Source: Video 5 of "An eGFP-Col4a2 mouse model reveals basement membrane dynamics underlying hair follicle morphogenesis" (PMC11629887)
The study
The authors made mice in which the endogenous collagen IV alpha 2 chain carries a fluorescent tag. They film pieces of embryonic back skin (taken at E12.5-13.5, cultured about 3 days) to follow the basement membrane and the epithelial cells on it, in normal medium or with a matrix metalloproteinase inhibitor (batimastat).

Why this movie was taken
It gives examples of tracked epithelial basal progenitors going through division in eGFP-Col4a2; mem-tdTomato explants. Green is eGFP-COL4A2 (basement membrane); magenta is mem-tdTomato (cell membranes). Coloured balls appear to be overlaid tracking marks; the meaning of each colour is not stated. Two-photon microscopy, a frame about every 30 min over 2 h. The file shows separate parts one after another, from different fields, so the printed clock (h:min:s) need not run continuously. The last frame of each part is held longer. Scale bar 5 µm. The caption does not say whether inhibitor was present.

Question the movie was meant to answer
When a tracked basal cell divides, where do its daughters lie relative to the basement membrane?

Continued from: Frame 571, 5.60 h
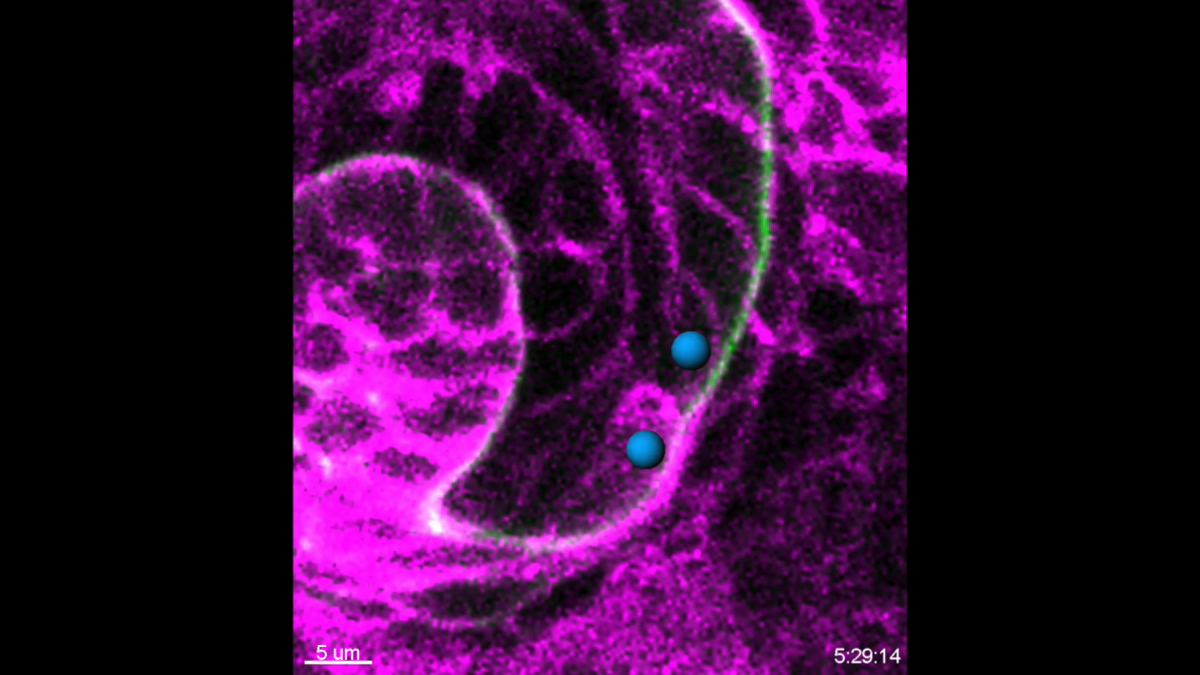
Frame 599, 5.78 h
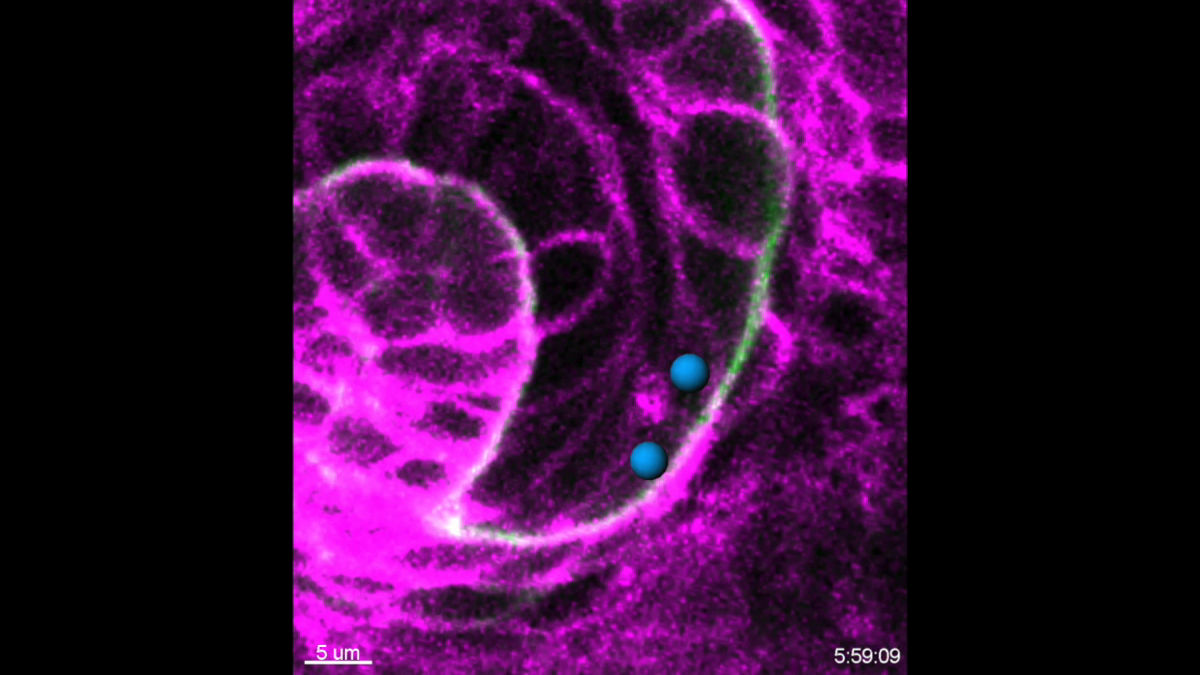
The two daughters remain side by side on the outer basement membrane, 30 to 60 min after division, so this example still shows a horizontal outcome. Their centres are about 7 µm apart and each lies 2 to 3 µm from the COL4A2 sheet; neither has moved inward like the first example's inner daughter. The bright mem-tdTomato patch has shrunk from about 5 to 2 or 3 µm and now sits between the sisters, on their side away from the matrix. This shifts the balance back toward membrane at the cleavage site, perhaps around a midbody, rather than a cap on the lower daughter. No complete interface is visible, so separation remains unproven. The inward dent in the sheet beside them has smoothed out, as would fit tension easing after cleavage; in embryonic mouse skin the basement membrane also straightens after division (PMC10557719).

Farther along the sheet, a basal neighbour now has a rounded outline about 8 by 10 µm where slender profiles lay before, possibly mitotic rounding. The continuous collagen IV sheet bows outward beside it by about 1 µm more than before, and COL4A2 is dimmer there. The sheet may yield and stretch around the cell, although a tilted or shifted section could give both. On the papilla-facing side, a small cell about 5 to 6 µm across is now fully outlined where the short bright membrane appeared, which supports, without proving, an untracked division there.

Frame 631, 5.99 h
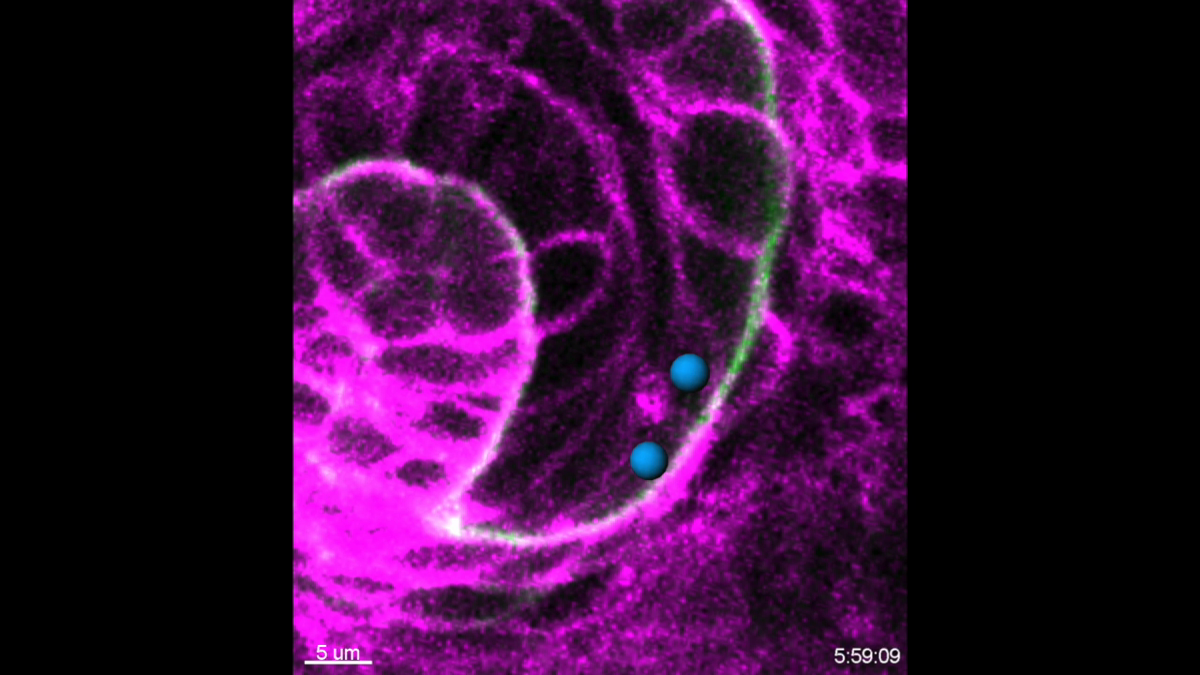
The two daughters are still at the same biological moment: the clock reads 5:59:09, and their mem-tdTomato signal, the rounded neighbour and the COL4A2 boundary are unchanged. The hold therefore does not show that the basal pair is stable. The clock has covered two hours since 3:59:26, so this is probably the end of the second example, with daughters about 30 to 60 min old and both bodies beside the outer collagen IV sheet.

The bright mem-tdTomato patch still has a small dark centre, as it did at 5:29:14, so it is probably the same structure, now more compact. It sits about 1.5 µm inward of the line joining the sisters. In many other epithelia, the furrow closes mainly from the basal side and leaves the midbody away from the matrix, which would fit. A membrane fold or a cluster of vesicles could look similar, and without a midbody marker neither the furrow's path nor abscission can be confirmed.

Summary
Hair follicle basal progenitors sit on a thin collagen IV sheet. They round up to divide, and the division axis sets where the daughters first lie. The movie shows two unrelated examples, titled by the authors "Perpendicular division" and "Horizontal division".

In the first, a tall progenitor at the follicle tip (2:29:39) widened by 2:59:35 and formed a closed oval by 3:29:31, probably in mitosis. By 3:59:26 it had divided roughly perpendicular to the sheet, and the daughters were still stacked at 4:29:22.

In the second, a progenitor in the rim around the papilla appeared undivided at 3:59:26 and 4:29:22, then rounded against the outer sheet by 4:59:18. By 5:29:14 it had divided along the sheet, and both daughters remained beside it at 5:59:09.

In both, the division axis lay within about 15° of the rounded mother's long axis in the imaged plane. COL4A2 stayed continuous in these sections, with no evident breach. Anaphase and furrowing fell between samples, and each pair was followed for at most about an hour after division. Several neighbouring outlines also changed, so shifting sections probably contributed.

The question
Both arrangements occur. After the perpendicular division, one daughter's centre lay about 7 µm from the brightest basement membrane line, within reach of the tilted sheet's COL4A2 haze, and the other about 16 to 17 µm away (3:59:26 and 4:29:22; labels 3.36 to 3.85 h). After the horizontal division, both lay about 2 to 3 µm from the outer sheet (5:29:14 and 5:59:09; labels 5.49 to 5.99 h).

The movie answers clearly for body position in these two cells, but only partly for attachment. Single sections can miss a thin basal process, and adhesions are unlabelled. In embryonic mouse epidermis, daughters of perpendicular divisions rarely keep basal contact, and little reorientation follows after an hour (PMC6959978); whether this holds in the follicle is not shown here. Two chosen examples cannot give the frequency of each outcome, later reinsertion, fate, or any effect of inhibitor, since treatment is not stated.

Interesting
1. Each mother's rounded shape matched her division axis, but her interphase shape did so only in the first example; the second leaned about 50° from the sheet before rounding, then divided along it. Basal contact during rounding also looked different: the first mother's lower edge sat about 4 µm from the brightest matrix (3:29:31), whereas the second pressed against the sheet (4:59:18). Retained contact might help hold the spindle parallel to the matrix. Confidence is low: two cells, single sections, a tilted sheet in the first, and rounded basal cells in embryonic skin are reported to stay attached (PMC10557719). Test with mosaic membrane labelling in 3D, a spindle marker, and integrin or LGN perturbation.

2. The collagen IV sheet changed shape beside dividing or rounded cells. It bowed outward by about 0.6 µm around the second mother's lower side, dented inward by about 0.4 µm between her daughters (5:29:14), then smoothed; beside a rounded neighbour it bowed outward by about 1 µm more than before (5:59:09). Tension from attached cells and mitotic pressure might both deform a compliant matrix. In embryonic skin, inward pinching under dividing cells is known (PMC10557719). Confidence is low to moderate, because the section also shifted. Test with DNA-labelled stacks every few minutes, while reducing cortical tension or locally cutting the matrix.

3. A bright membrane patch with a dark centre shrank between the horizontal sisters and lay about 1.5 µm inward of the line joining them (5:29:14 to 5:59:09). It could be a midbody region left by a furrow closing from the basal side. Confidence is moderate that it is division-related, low that it is a midbody. Test with faster imaging of a midbody marker such as labelled MKLP1.

